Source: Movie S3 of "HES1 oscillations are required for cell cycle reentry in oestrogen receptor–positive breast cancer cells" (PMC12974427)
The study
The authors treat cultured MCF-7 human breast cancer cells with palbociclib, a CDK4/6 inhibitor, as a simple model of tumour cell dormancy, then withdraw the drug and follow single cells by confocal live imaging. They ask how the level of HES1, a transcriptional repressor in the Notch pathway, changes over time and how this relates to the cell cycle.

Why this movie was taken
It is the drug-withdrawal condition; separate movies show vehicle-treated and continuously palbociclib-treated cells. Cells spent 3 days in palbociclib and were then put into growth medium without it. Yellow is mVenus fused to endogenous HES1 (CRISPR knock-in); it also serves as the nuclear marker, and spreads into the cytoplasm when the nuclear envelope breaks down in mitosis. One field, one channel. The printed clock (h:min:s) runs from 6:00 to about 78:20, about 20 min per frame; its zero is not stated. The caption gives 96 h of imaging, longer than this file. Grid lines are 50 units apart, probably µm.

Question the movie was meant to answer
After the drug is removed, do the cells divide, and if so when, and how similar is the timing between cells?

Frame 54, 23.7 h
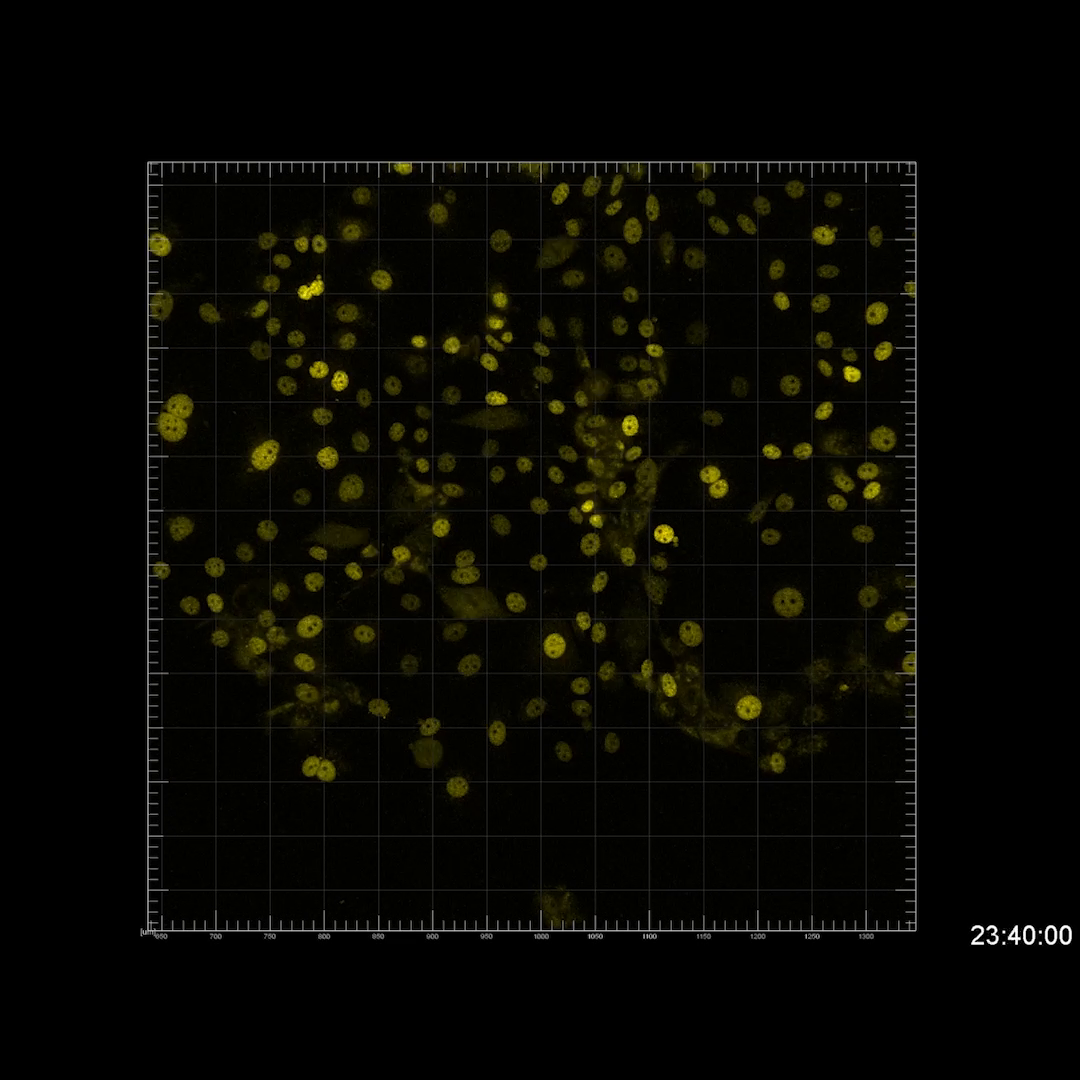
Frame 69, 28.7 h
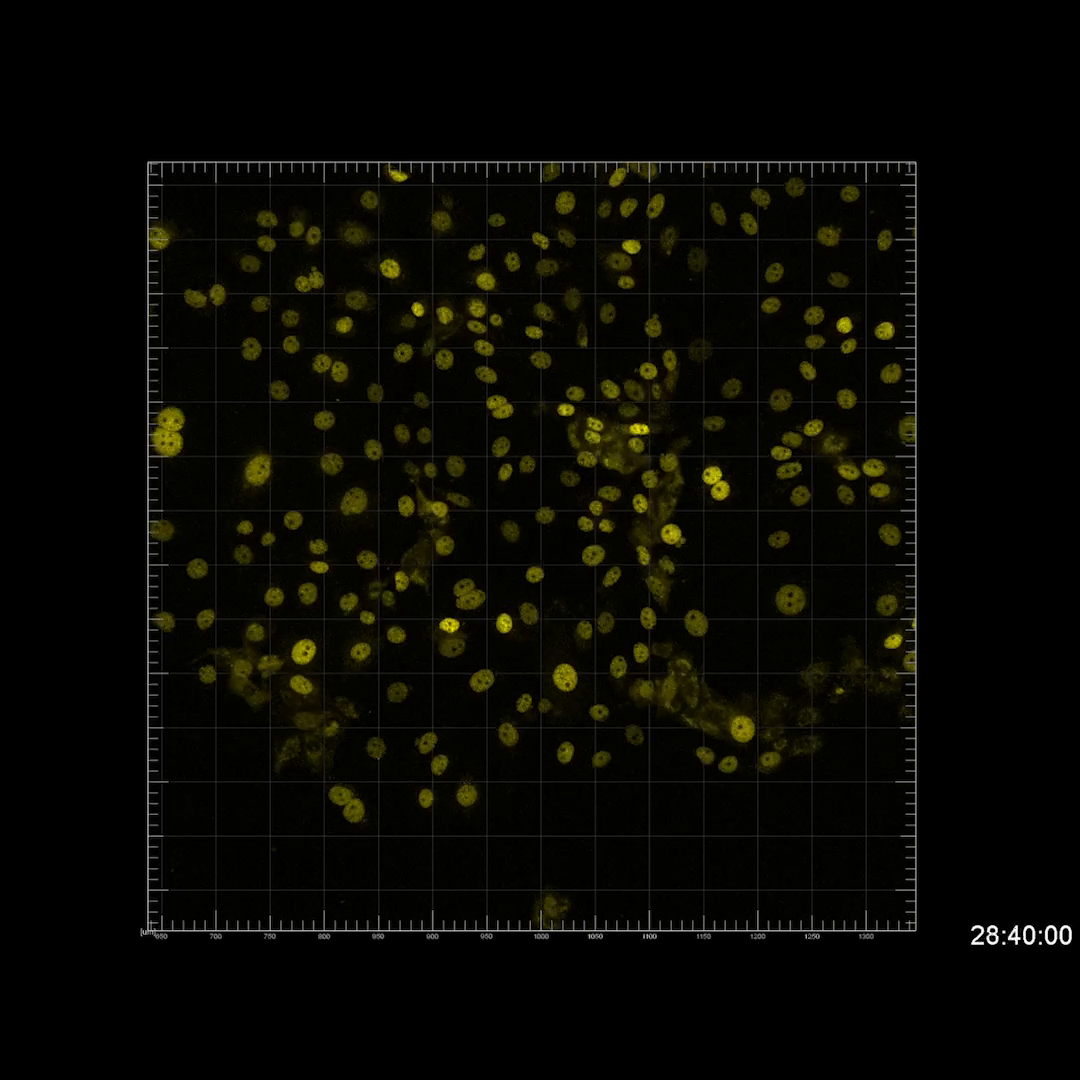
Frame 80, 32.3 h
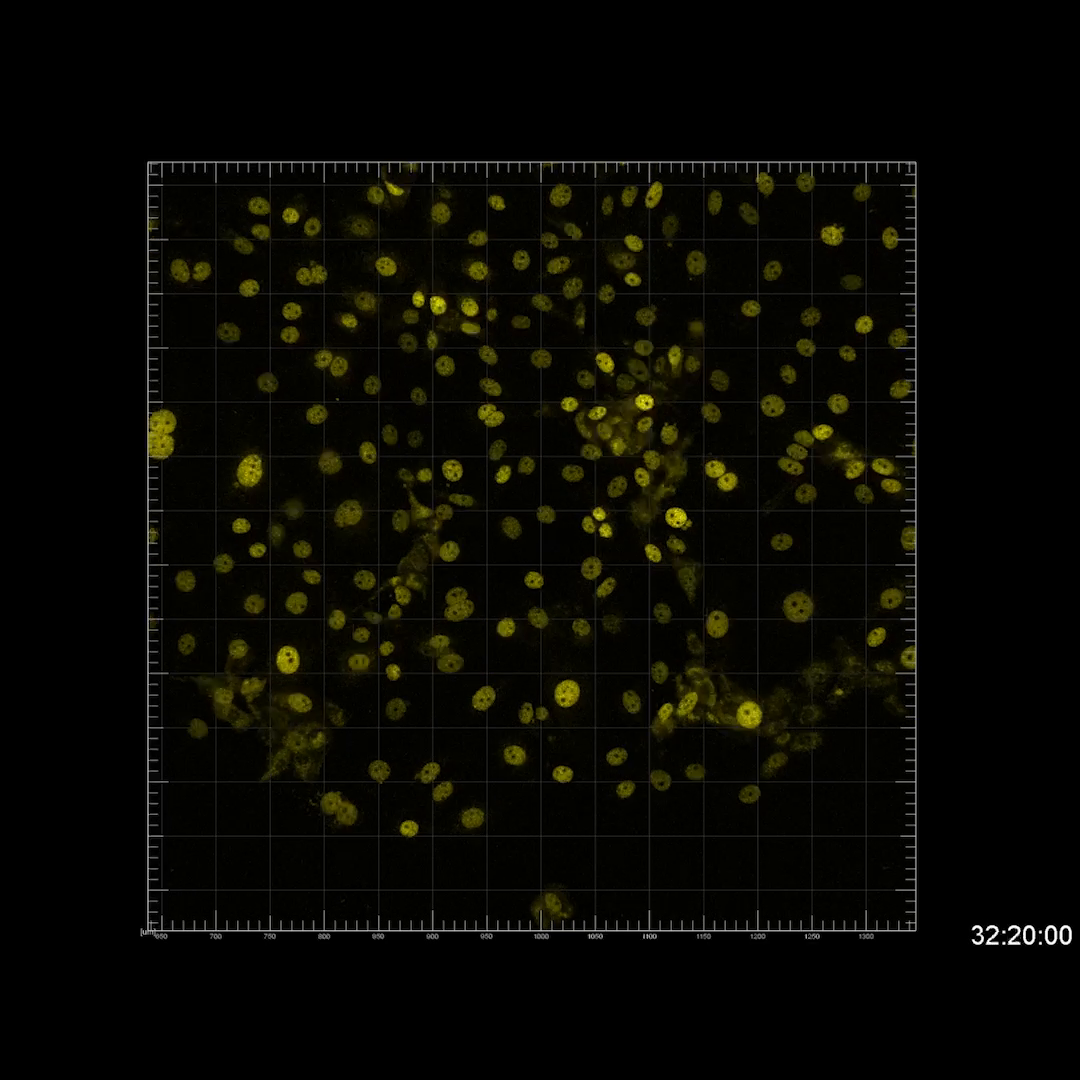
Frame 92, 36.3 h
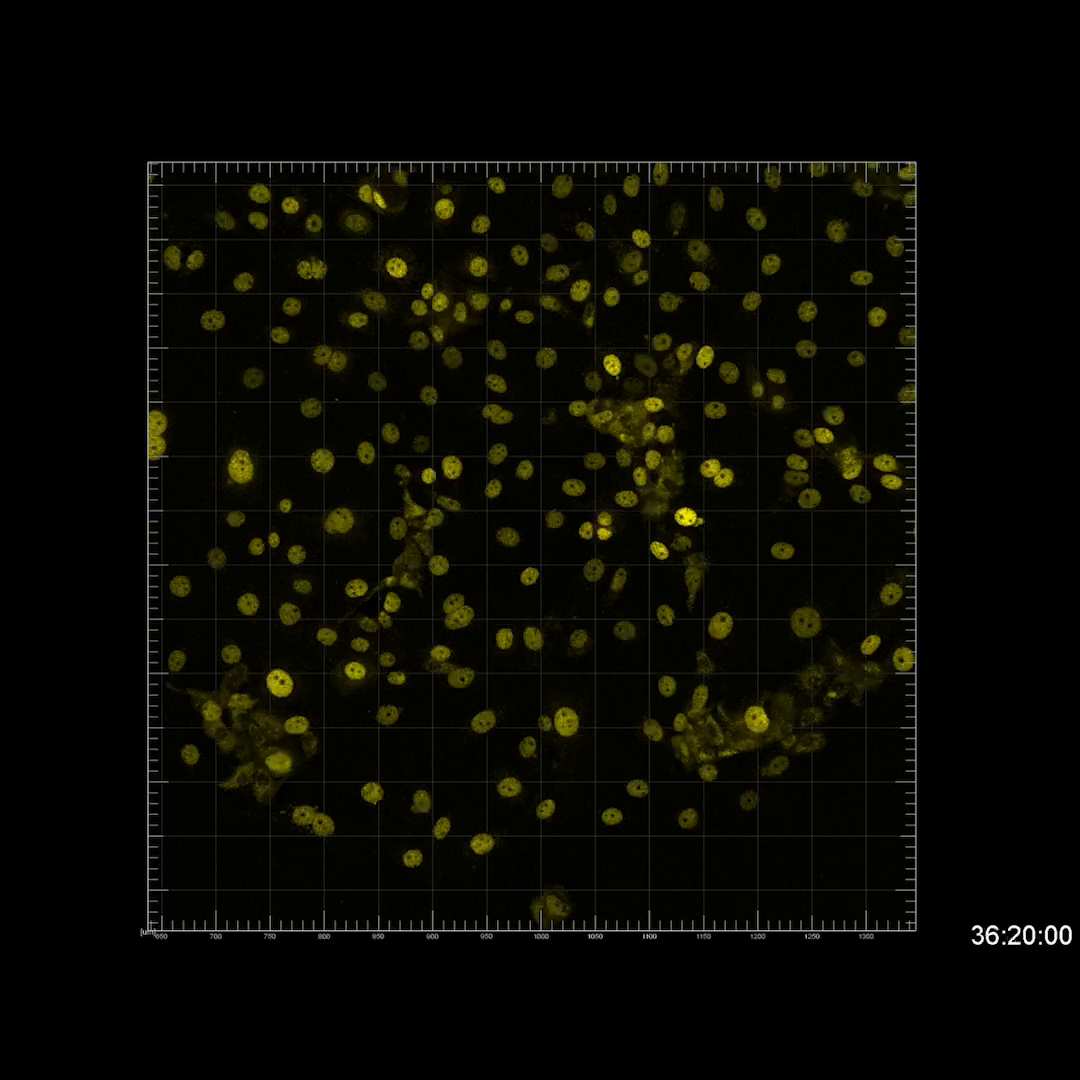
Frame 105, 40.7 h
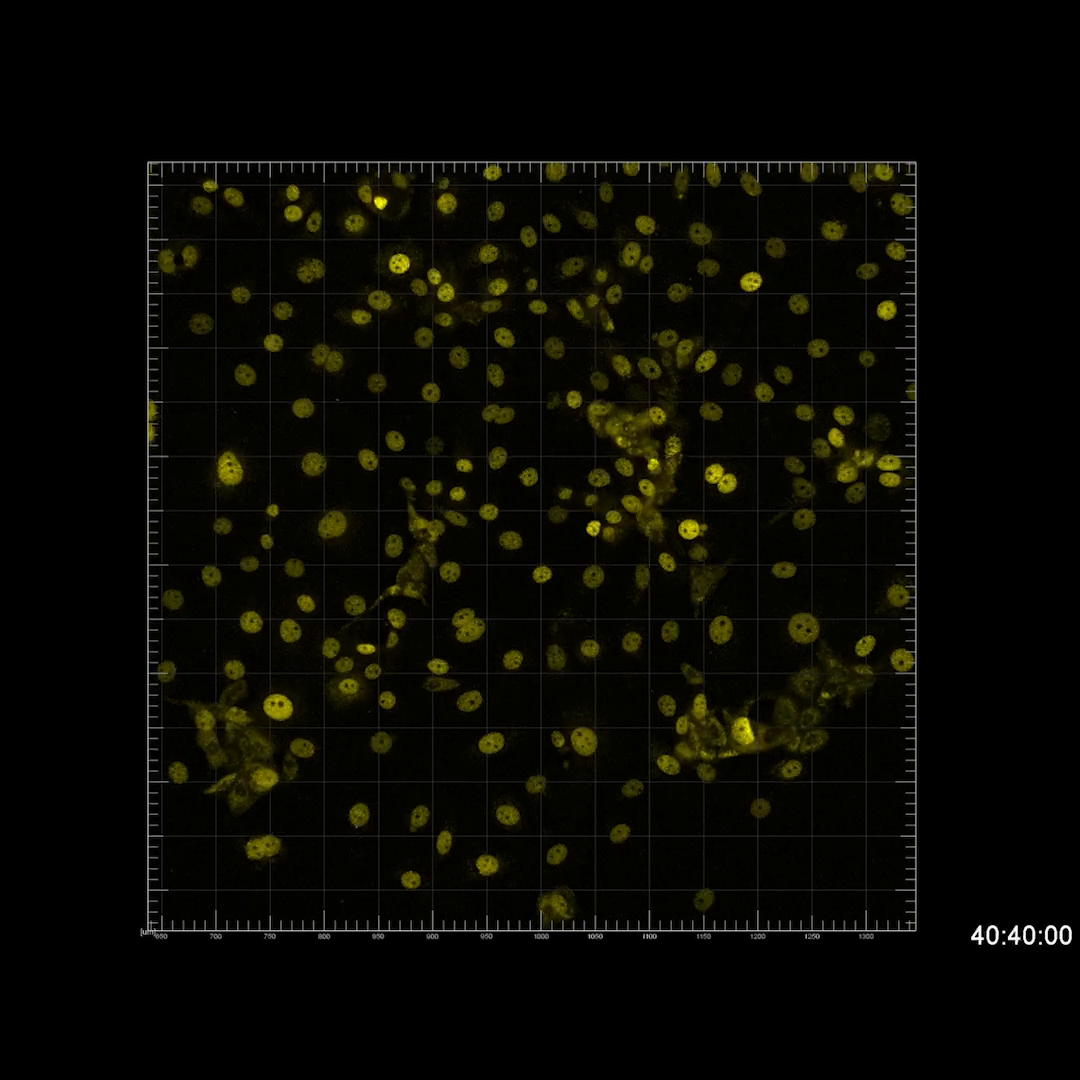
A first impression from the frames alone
A probable binucleate cell divides into three nuclei, and two that stay touching enter mitosis together 58 h later. Seen: two touching nuclei lose their HES1 boundary together at 17:00, and three nuclei are present by 18:20. Two unequal ones stay touching and visibly large until 76:00, then one shared dim cloud replaces both at 76:40, later angular with a long tail. Ordinary families took 22-29 h between divisions. Established: a shared cytoplasm synchronises mitotic entry, and extra centrosomes allow multipolar spindles. Inference: cytokinesis failed on one side, leaving a viable aneuploid binucleate cell that grew and needed more than two ordinary cycles to return to mitosis. Such a slow-cycling lineage after drug release could feed genome instability.

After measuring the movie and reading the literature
Probable two-nucleus cell makes three nuclei
After a growth-arresting drug was removed, one breast cancer cell that almost certainly had two nuclei divided into one ordinary cell and one cell with two unequal nuclei, and those two nuclei entered the next division together about 60 hours later, which was not unusually slow for this field.

Not testable here: there is no membrane, spindle or DNA marker, the film ends before the second outcome, and this is one family.

In the release movie two nuclei, 27 um apart at 6 h, come to touch. At 17:00 both lose their HES1 boundary within one 20-minute frame and one round cloud with no internal border replaces them. By 18:20 there are three nuclei: two unequal ones side by side and one apart. The signal is conserved: 54,200 units before, 47,900-52,200 in the cloud, 65,600 in the three nuclei. The unequal pair stays touching and grows until 76:20, then both boundaries vanish together. The observation is confirmed.

Do the two nuclei share one cytoplasm? If so, their HES1 should rise and fall together. It does: r = 0.97 over 168 frames (0.93 detrended), above every one of 65 other nuclei compared (maximum 0.79 and 0.58) and unlike the separate sister (-0.11). The mother's two nuclei also matched before 17 h (0.89 detrended, against a 95th percentile of 0.71), although their raw value, 0.88, is not exceptional. With same-frame entry twice and three products, this makes a binucleate mother, a multipolar division and one failed separation the best account. Pole number and aneuploidy are inferred.

The claim of exceptional slowness does not hold. Nine ordinary first-wave daughters seen to re-divide took about 24-59 h; five took 55 h or more, and six or seven others had not divided when the film ended. The binucleate daughter's 59.7 h is at the end of that range, not outside it. Against this, the paper's example cells divide every 20-27 h and its two-generation average is 57 h, and the sister took 41.0 h; many tracks were lost, so my sample favours isolated cells.

A vehicle-treated pair also entered mitosis as one cloud, and another touching pair in the release field never divided. My automated search missed the known events, so I give no frequency and no link to palbociclib.

Fig. 1F appears to show this very field: the first cloud carries a mitosis arrow at 18 h, and the touching pair sits above the cell enlarged at 24 h. The text and legends examined do not mention it. Binucleate cells dividing three ways and incomplete multipolar mitoses leaving binucleate daughters are already filmed, and multipolar MCF-7 divisions are known. It is a clear example of a known event.

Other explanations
(1) Two adjacent mononucleate cells in mitosis by coincidence, about 3%. For: first-wave mitoses are partly synchronous (Fig. 1H), nuclei start 27 um apart, no membrane marker. Against: same-frame breakdown twice, three products, no corpse, and matched HES1 fluctuations. Caveat: touching nuclei can share a little blurred light, which could raise r for the daughters, but not for the mother's nuclei while apart.
(2) Fusion of two cells, then multipolar mitosis, about 3%. Fusion during the film is made unlikely by HES1 matching from frame 3; fusion or failed division before 6 h cannot be told apart.
(3) Identity swap or splice, about 2%: the distinctive pair is recognisable across frames 131/132 and 198, and the split fit found it in 168 of 168 usable frames.
(4) Four poles with two masses joined in the dumbbell nucleus: a variant of the best explanation, not separable here.
(5) Final cloud is death, not mitosis: unlikely (signal 56,500 to 105,300 against 102,900 before) but daughters were never seen.

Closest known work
Nearest, opened: PMC5355243. Same: binucleate cells divide three ways, and incomplete multipolar mitoses give binucleated daughters, by live imaging. Differs: asbestos, epithelial and mesothelial cells, chromosome-level proof.
PMC6721694 (opened): multipolar divisions and polyploidy in heated MGC-803 and MCF-7 cells; cites 97% of binuclear HeLa forming tri- or tetrapolar spindles. Same line; different trigger.
PMC8922273 (opened): palbociclib washout gives micronuclei and DNA damage in MCF7; not shown to be the cause here.
PMC554097, PMC2289843, PMC13325660: abstract openings only; no checkpoint for two nuclei; unequal DNA after multipolar mitosis; viable spontaneous multipolar mitosis.
What is left as new: one example after palbociclib release, with HES1 fluctuating in unison in two nuclei for about 56 h (frames 44-212).

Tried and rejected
Automatic cloud count: missed visible mitoses, not used. Automatic tracking of the touching nuclei as separate objects: tracks merged, replaced by a two-component split of the joint mask. Paired-breakdown search: missed both known events, so no frequency. First division finder superseded; its one 20.7-h interval not used. Survival curve unreliable: several second mitoses were labelled 'lost' or 'edge', so image strips were used. The 46-50 h bump of candidate mitoses is mostly debris vanishing at 131/132.

